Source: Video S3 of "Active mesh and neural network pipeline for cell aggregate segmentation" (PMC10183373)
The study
The authors build a pipeline that combines a neural network with deformable 3D surface meshes to outline and track individual cells in small cell aggregates, and test it on cultured mouse mammary gland organoids.

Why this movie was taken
It is the third of six organoids, grown in Matrigel from healthy mammary glands of female mice. Membranes carried tdTomato and DNA was stained with SiR-DNA; both were imaged by dual-view oblique plane microscopy every 11 min for 24 h. The movie shows no raw fluorescence, only a 3D rendering of the segmentation: solid volumes are nuclei, wireframes are cell membranes. Nuclear meshes were manually corrected and tracked; membrane meshes were fitted automatically from them. The paper does not explain the colours, which seem to distinguish individual cells. Motion of the organoid's centroid is removed, but rotation of the whole organoid is not. Single panel; no clock or scale bar; a nucleus is about 8 µm across.

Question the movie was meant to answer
When every cell and nucleus of an organoid is segmented and followed for 24 h, how do cell positions, shapes and number behave over time?

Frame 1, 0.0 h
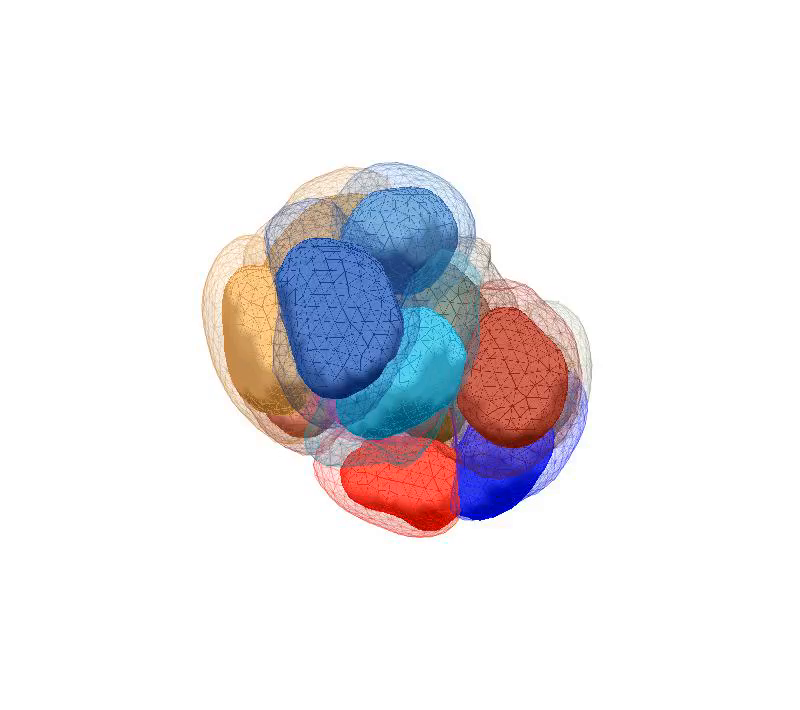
This is a young mammary organoid, a small cluster of epithelial cells from healthy mouse gland embedded in Matrigel. In other work, such cells hold together through E-cadherin junctions and grip the laminin-rich matrix through integrins. As they proliferate, many clusters polarise and open a lumen, and some rotate as a whole, driven by actomyosin and traction on the matrix. The rendering reduces each cell to a nucleus, from SiR-DNA, inside a tdTomato-derived membrane outline. Following both for 24 h tests whether cells keep their neighbours, exchange places, deform or divide, though this view alone cannot exclude whole-organoid rotation as a cause of shared movement.

At the start the organoid is compact, lobed and slightly elongated, about three nuclei across, so probably near 24 µm. Roughly ten cells can be made out from this side; the authors' rendering from another side at the same time brings the total to about thirteen. Outer cells bulge toward the matrix but flatten where they meet, as expected if adhesion and cortical tension balance. Nuclei fill much of each cell, and several are oval or flattened, with one at the periphery indented, which probably reflects crowding. All visible nuclei are large and separate, with no paired or condensed plates to suggest mitosis. No lumen is evident, but overlapping cells could hide a small one.

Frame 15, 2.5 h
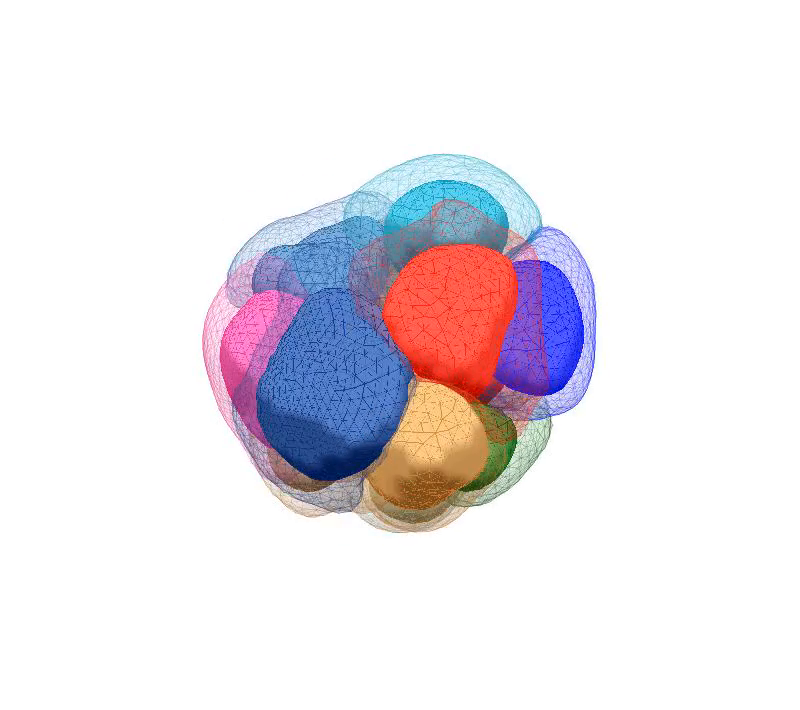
The organoid is turning coherently. One cell near the front stays roughly in place while its neighbours circle it anticlockwise in unbroken order. The cell beside it swings to the upper rim, the one below it moves to its flank, and one from the opposite side arrives beneath. A cell from the far side emerges at the lower edge as another passes out of sight behind. The shared direction and kept order favour whole-organoid rotation over random swapping, with the steady cell near the axis. The turn is roughly a quarter in 2.5 h. In other mammary acini this comes from actomyosin-driven traction on the matrix, probably the case here.

The turning is not fully rigid. The circling cell that began at the lower margin presses against the central one, while the cell ahead of it draws away, so contacts are loosening and reforming. That cell's indented nucleus now looks fuller, though a changed viewing angle may contribute. The ball looks rounder, and no division is evident.

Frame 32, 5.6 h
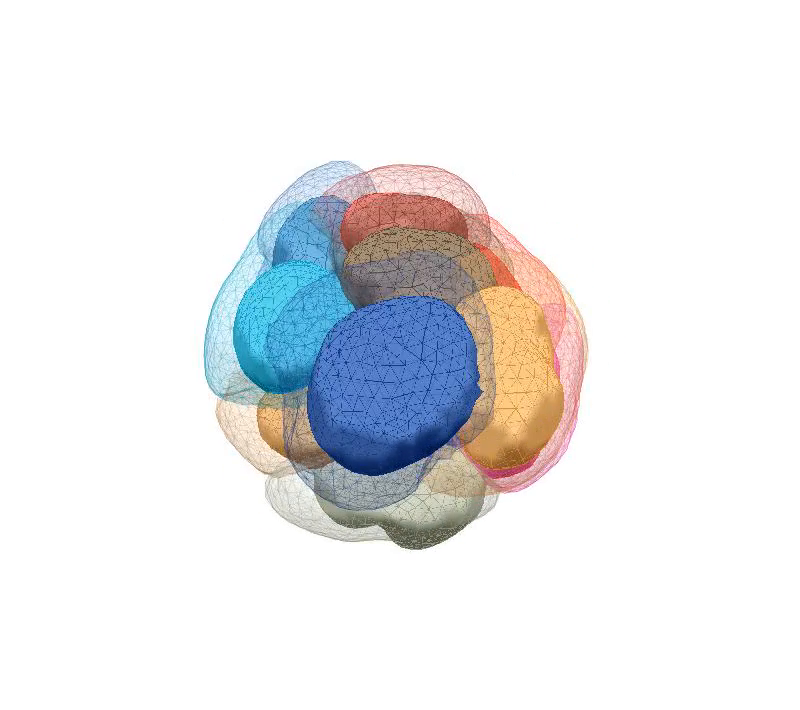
The organoid keeps turning anticlockwise, but its cells now slide past one another and the axis seems to tilt. The cell on the left flank travels beneath the cluster to the opposite flank, close to half a turn, while the cell at the top covers only about a quarter and the one at upper right hardly circulates. A rigid spin about one fixed axis would not give such unequal paths. The front position changes hands too: the lower cell moves up to occupy it by 3.6 h, pushing the earlier axial cell to the left and then down. That displaced cell comes back round the lower side and holds the front again by about 5.5 h. The steady axial cell noted earlier therefore left the axis and returned to it. Probably cortical actomyosin and matrix traction drive the turning while junctions remodel.

The returning cell's nucleus appears bent and two-lobed at 5.1 h, then broad and single again. Squeezing past neighbours or a changed viewing angle explains this better than division, and no daughter pair is visible. The organoid's overall size holds steady, with no clear growth.

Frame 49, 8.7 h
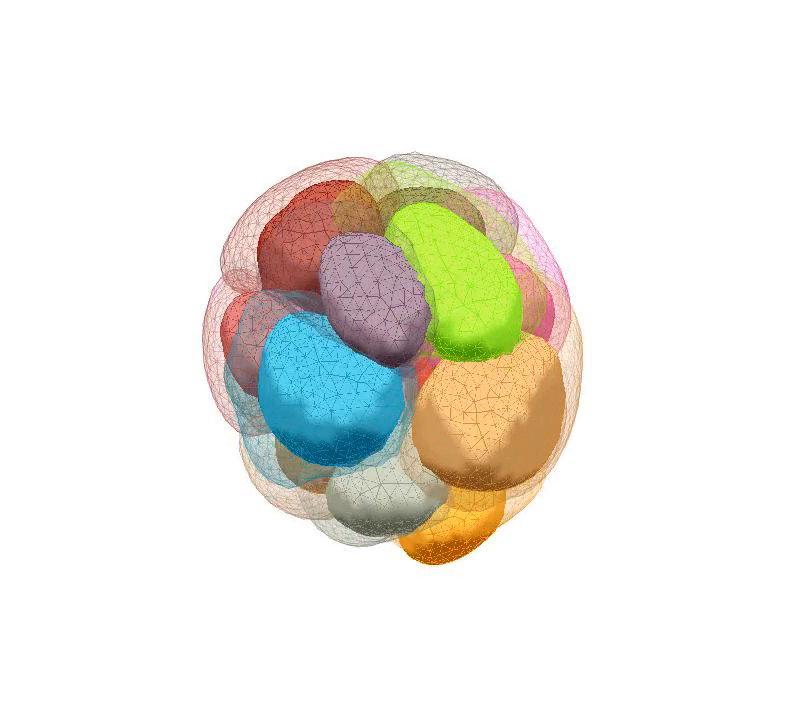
Two cells of the organoid divide in quick succession. The cell at the front has a deeply notched nucleus at 7.8 h, then at 8.0 h a broad, rounded one inside a swollen membrane, as in mitotic rounding. By 8.2 h its track is gone and two newly tracked nuclei lie one over the other at its site; by 8.7 h they sit side by side, each in contact with different neighbours. The second division is at the lower right margin, where the cell there loses its track after 8.4 h and a new nucleus lies in its place at 8.5 h. The authors' rendering from another side shows that cell replaced in one step by two smaller cells lying side by side against the matrix. Chromosome condensation and cleavage are not seen, so both divisions are inferred from the tracks. Growth factors and matrix adhesion probably support this cycling.

Rotation continues around the events but not steadily. Most outer cells slip clockwise by 6.2 h, then turn anticlockwise together, most by about 40–60° and one at the top by nearer 80–90°, by 8.2 h, before the cluster tilts again. Such reversals suggest that the cells' traction is not locked to one direction.

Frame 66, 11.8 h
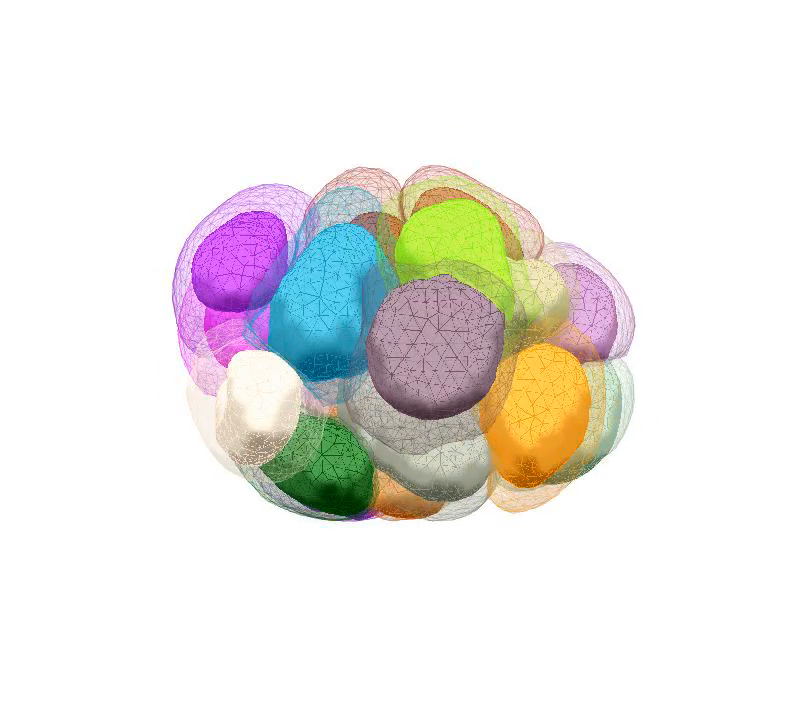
The organoid goes through a burst of division. By 11.3 h two cells at opposite flanks bulge far into the matrix, widening the cluster, as mitotic rounding would do. At 11.6 h both tracks have ended. On the left, two small nuclei replace one, and a third new identity appears beside them at 11.8 h, close to where another cell's track ends. On the right, the rounded cell is replaced by two, one at the far edge and one lower down; the authors' rendering from another side shows them side by side at the matrix surface. That same view shows one more cell on the far side replaced by two at 11.5 h. A further cell behind the upper right lost its track at 9.8 h as two new identities appeared near its site, so it too probably divided. The organoid is now wider and flatter, about 1.4 times as long as broad, probably because new cells spread its sides, though tilting could contribute.

The pair born near 8.2 h stays in contact, supporting that division; the smaller sister's nucleus looks larger, consistent with post-mitotic growth. Movement continues unevenly: the daughter born at the lower edge near 8.5 h climbs to the front by 9.8 h, then shifts to the right flank. Cells remain able to slide past neighbours while others divide.

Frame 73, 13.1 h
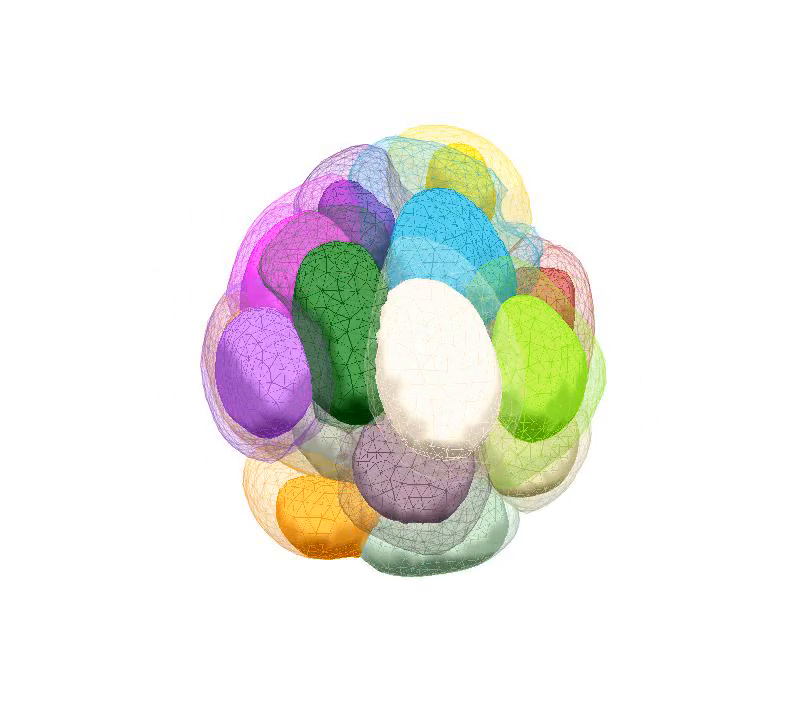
The organoid has swung into a fast, coordinated clockwise turn, opposite to its early direction. The outer cells keep their order as they move roughly 60–90° in 1.3 h, faster than the first quarter turn; the long axis seems to turn with them, suggesting the widening at 11.8 h was partly a real elongation. Probably most cells' traction on the matrix has realigned. The turn is still not rigid: the cell at the front slides toward the lower rim as one from the left flank takes its place.

That incoming cell, recently given a new identity, has a nucleus that enlarges strikingly by 12.7 h. Chromatin decondensation and nuclear import after division would explain this, though turning toward the viewer adds to it.

Another division is possible at the top. A cell bulges outward there at 12.9 h, as in mitotic rounding, and by 13.1 h its track is gone and a small new nucleus lies near its site. No second new nucleus is visible: the partly hidden one to the left belongs to a cell already present since 11.6 h. A sister could lie behind, but relabelling fits too.

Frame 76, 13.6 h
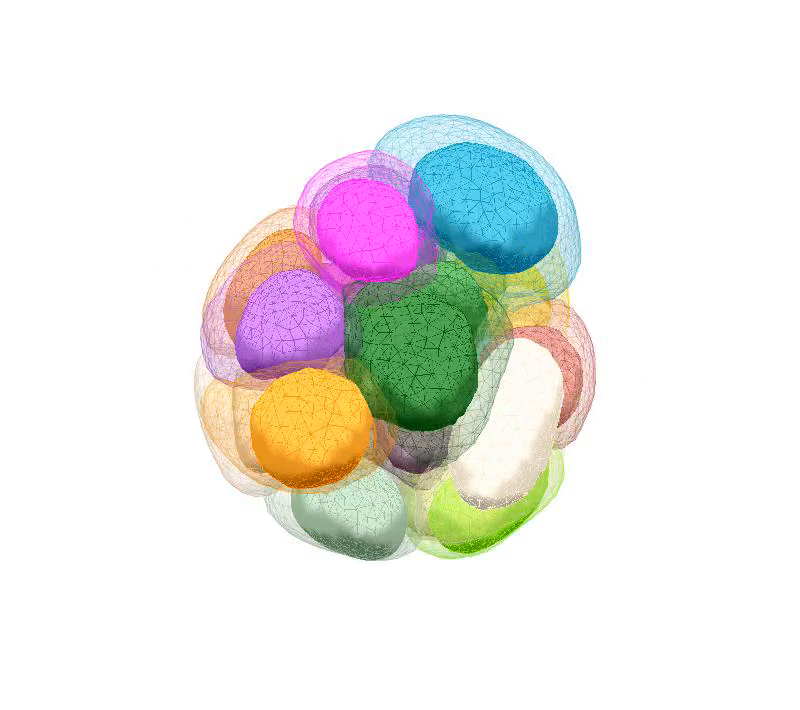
The organoid keeps its fast clockwise turn while the spin axis tilts, so cells are both carried around together and brought across the front. The cell on the right flank swings to the lower rim, and cells at the lower margin shift leftward and upward, covering roughly 25–50° in half an hour. The front cell slides toward the lower right as its left neighbour takes its place. The unequal paths again suggest sliding superimposed on shared rotation, probably powered by actomyosin and matrix traction.

The displaced front cell's nucleus now looks narrow and curved. This strengthens viewing angle as a cause of its apparent enlargement at 12.7 h, and suggests a flattened nucleus curving around its neighbour. Its replacement looks lobed at 13.6 h, but the extra lobe is a second, similarly coloured nucleus that has come into view behind it. The front cell keeps its own track and size, so emergence from behind is likelier than its division; the newcomer could be a daughter of the cell lost at the top at 13.1 h.

At the upper rim, one cell bulges into the matrix. Its nucleus looks narrow at 13.5 h, then broad at 13.6 h inside a swollen membrane. Mitotic rounding is possible, but reorientation would also fit, and no daughters appear.

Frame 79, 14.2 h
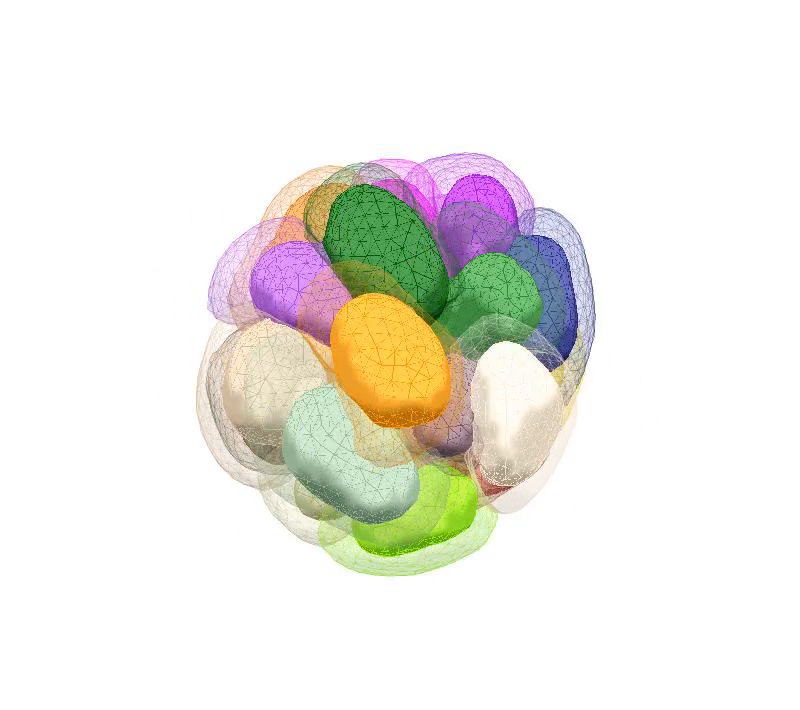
The cell bulging into the matrix at the upper rim has possibly divided. Its large nucleus is present at 13.6 h in a swollen membrane, as in mitotic rounding, and by 13.8 h its track has ended and a smaller new nucleus in its own membrane lies at the right of its site. The nucleus beside it on the left is not its sister: that cell was tracked from 11.6 h and was partly covered by the bulging cell. A second nucleus just below was also in view before the track ended. One daughter at most can therefore be recognised here; a sister may be hidden, and relabelling cannot be excluded. The new nucleus then becomes longer and narrower along the rim, probably flattening against its neighbours, though rotation contributes.

The organoid's motion continues throughout. The spin axis has tipped further: cells below climb across the front, the former front cell moves up about one nuclear width, and the upper cells pass toward the back. The lower margin still slips clockwise, so rolling and spin are combined. With the bulge gone, the cluster is rounder.

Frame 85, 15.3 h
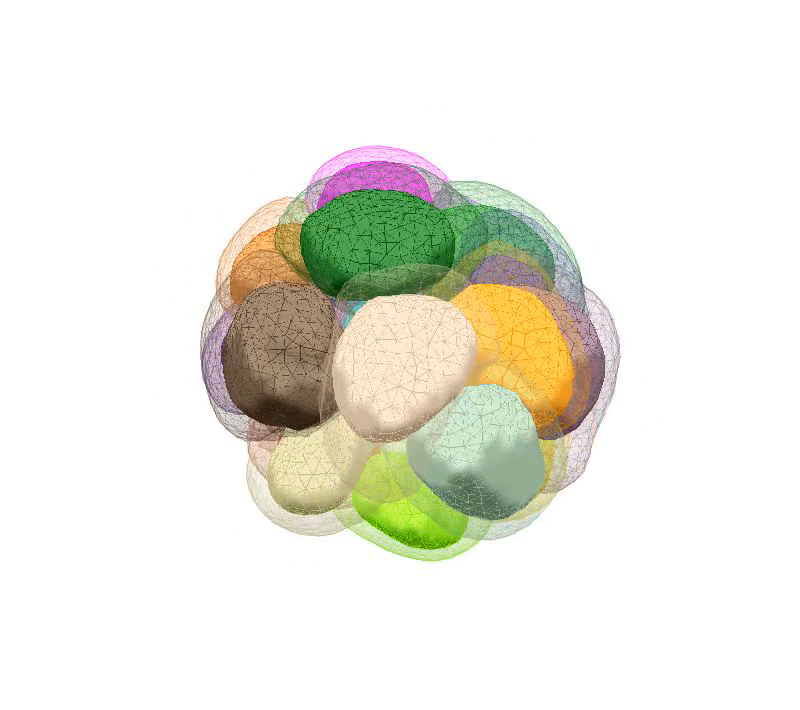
The organoid has switched to rolling about a roughly upright axis. Cells around its middle sweep rightward across the front, while one upper and one lower cell stay near the ends of that axis. The cell on the left flank reaches the front by 14.9 h, roughly 45° in 0.7 h, as the former front cell moves to the right and the pale cell beyond it passes behind. Another cell fills in the left flank. The sweep then slows, so the turning comes in bouts, probably as cells realign their traction on the matrix.

The incoming cell also wedges between neighbours, and a cell at its upper left disappears behind it rather than joining the sweep. Its nucleus is narrow at 14.5 h, bent at 14.7 h and broad by 14.9 h, while the displaced cell's nucleus narrows, then widens. Changing view contributes, but such rapid bending probably also reflects squeezing by neighbours. Both keep their tracks, and no new division is evident.

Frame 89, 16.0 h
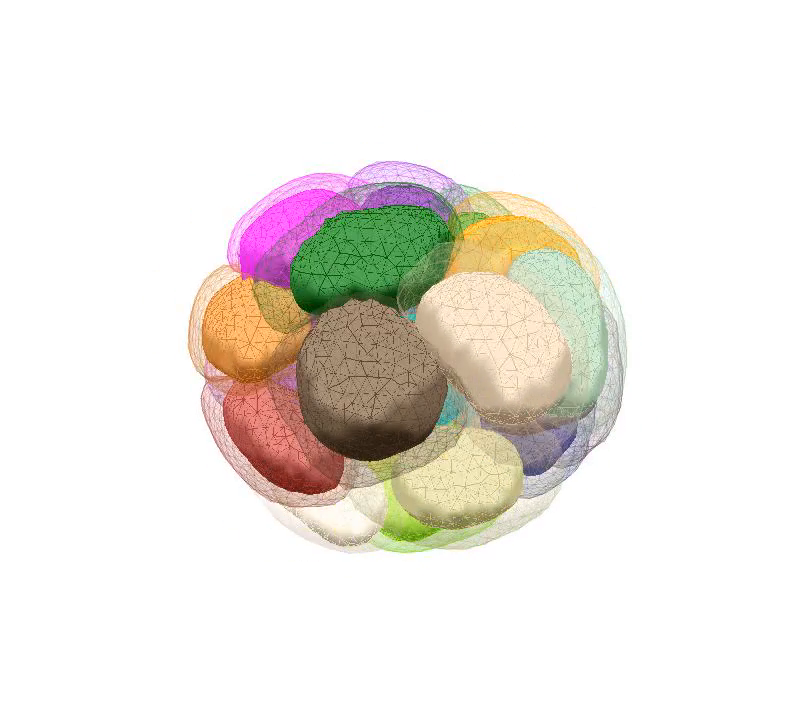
The organoid has resumed turning after its brief slowdown, now mainly around one cell near the upper front. That cell hardly moves, while its neighbours circle it anticlockwise: those below sweep rightward, the right flank climbs, the left flank descends and, by 16.0 h, the top cell slips left. The turn gathers pace from 15.6 h and carries the left-hand cell about 40° to the front. The pivot cell's nucleus tilts the same way, so one inclined axis explains most paths. This looks more like coordinated rotation than neighbour exchange, probably because matrix traction has realigned across many cells.

The former front cell's nucleus narrows by 15.8 h, then looks broad and oblique by 16.0 h. Changing view and squeezing both fit, as before. Through gaps between the front cells, a deeper nucleus stays near the centre of the cluster, so it is probably an interior cell; this argues against a large central lumen. Cells appearing at the margins probably come from behind, and no division is evident.

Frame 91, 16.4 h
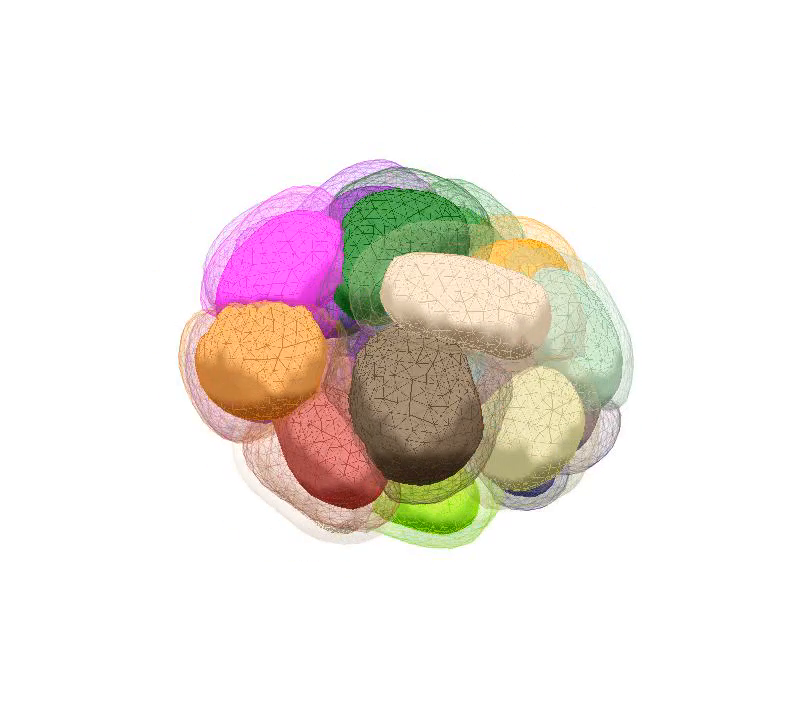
The organoid continues its anticlockwise turn, faster in the second half of the interval, but its cells no longer follow one rigid path. The lower cell swings rightward and climbs the flank, the left-flank cells descend, and the front cell shifts down and right. The cell to its upper right instead slides up and left, its membrane now overlapping the former pivot cell. That pivot cell has shifted right, so it was only temporarily near the axis. Probably cortical actomyosin and junction remodelling let neighbours slip while shared matrix traction turns them.

The sliding cell's nucleus swings roughly 30° and looks flatter, pressed close to the front cell. Much of this matches the turn, but compression between neighbours may add to it. The left-flank nuclei look larger, mainly because they rotate toward the viewer. The tracks give no sign of division. The deep nucleus is now mostly covered by the front cells, so this view adds little about a lumen.

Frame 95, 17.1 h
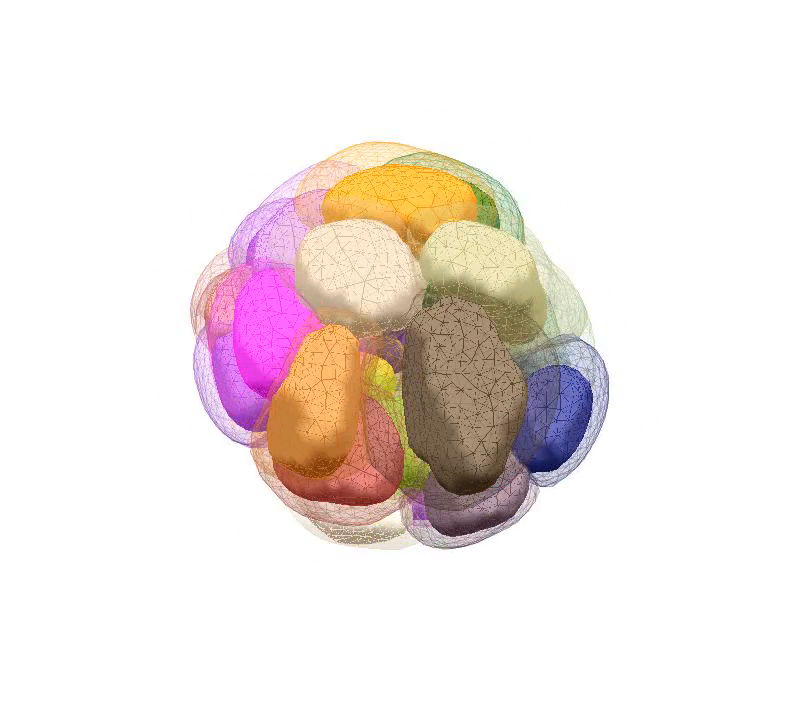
The organoid keeps turning anticlockwise, but its upper right half now moves much faster than its lower left. The cell above the front cell and the one on its right flank each travel roughly 70–80° in 0.7 h, ending side by side above it, while the left-flank cells descend only about 25° and the cell beneath them barely moves. A cell from behind the right flank even passes leftward along the lower margin, against the flow. A tilting axis explains part of this; the rest is probably neighbours slipping as junctions remodel.

The front cell stays near the centre, yet its nucleus goes from rounded at 16.7 h to angular at 16.9 h and elongated by 17.1 h. Squeezing between passing neighbours probably contributes, though it may also be turning. The left-hand cell's nucleus narrows too, and a gap between them exposes deeper nuclei, again arguing against a large central lumen. The lower-margin cell is lost from clear view by 17.1 h, but no daughter pair is evident.

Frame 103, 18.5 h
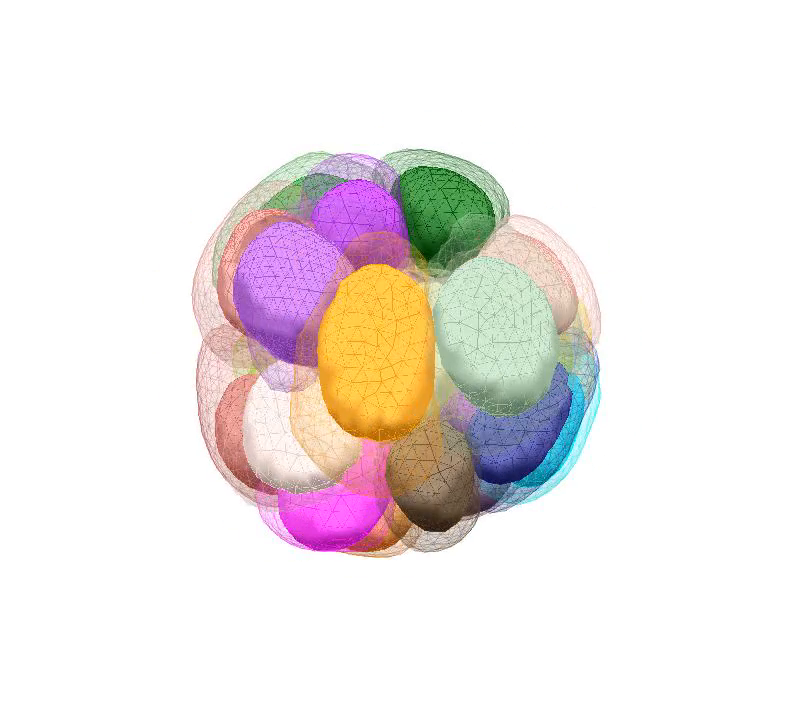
The organoid now rolls top to front: cells from the upper side descend across the face turned toward us, while the former front cell and those below it move to the lower margin. The fastest step comes between 17.3 and 17.5 h; a slower clockwise swing follows as the right flank sinks and the lower-front cell moves left.

A division at the front is possible, but its parent is uncertain. The upper front track ends after 17.3 h, and at 17.5 h two new identities appear, one at the front and one at the upper right, with another cell already between them. In the same step the large front cell's nucleus falls to about half its projected area and stays small, while the new front nucleus lies beside it, so this pair could instead be the daughters. Relabelling or emergence from behind remains possible; cleavage is not seen.

Neighbour exchange is clearer here than before. The cell at the front centre at 17.6 h has a narrow, dented nucleus by 18.0 h, then is covered as the cells on either side meet over it by 18.5 h. Rolling alone would not close this gap, so it is probably squeezed inward as junctions remodel, perhaps under cortical actomyosin tension.

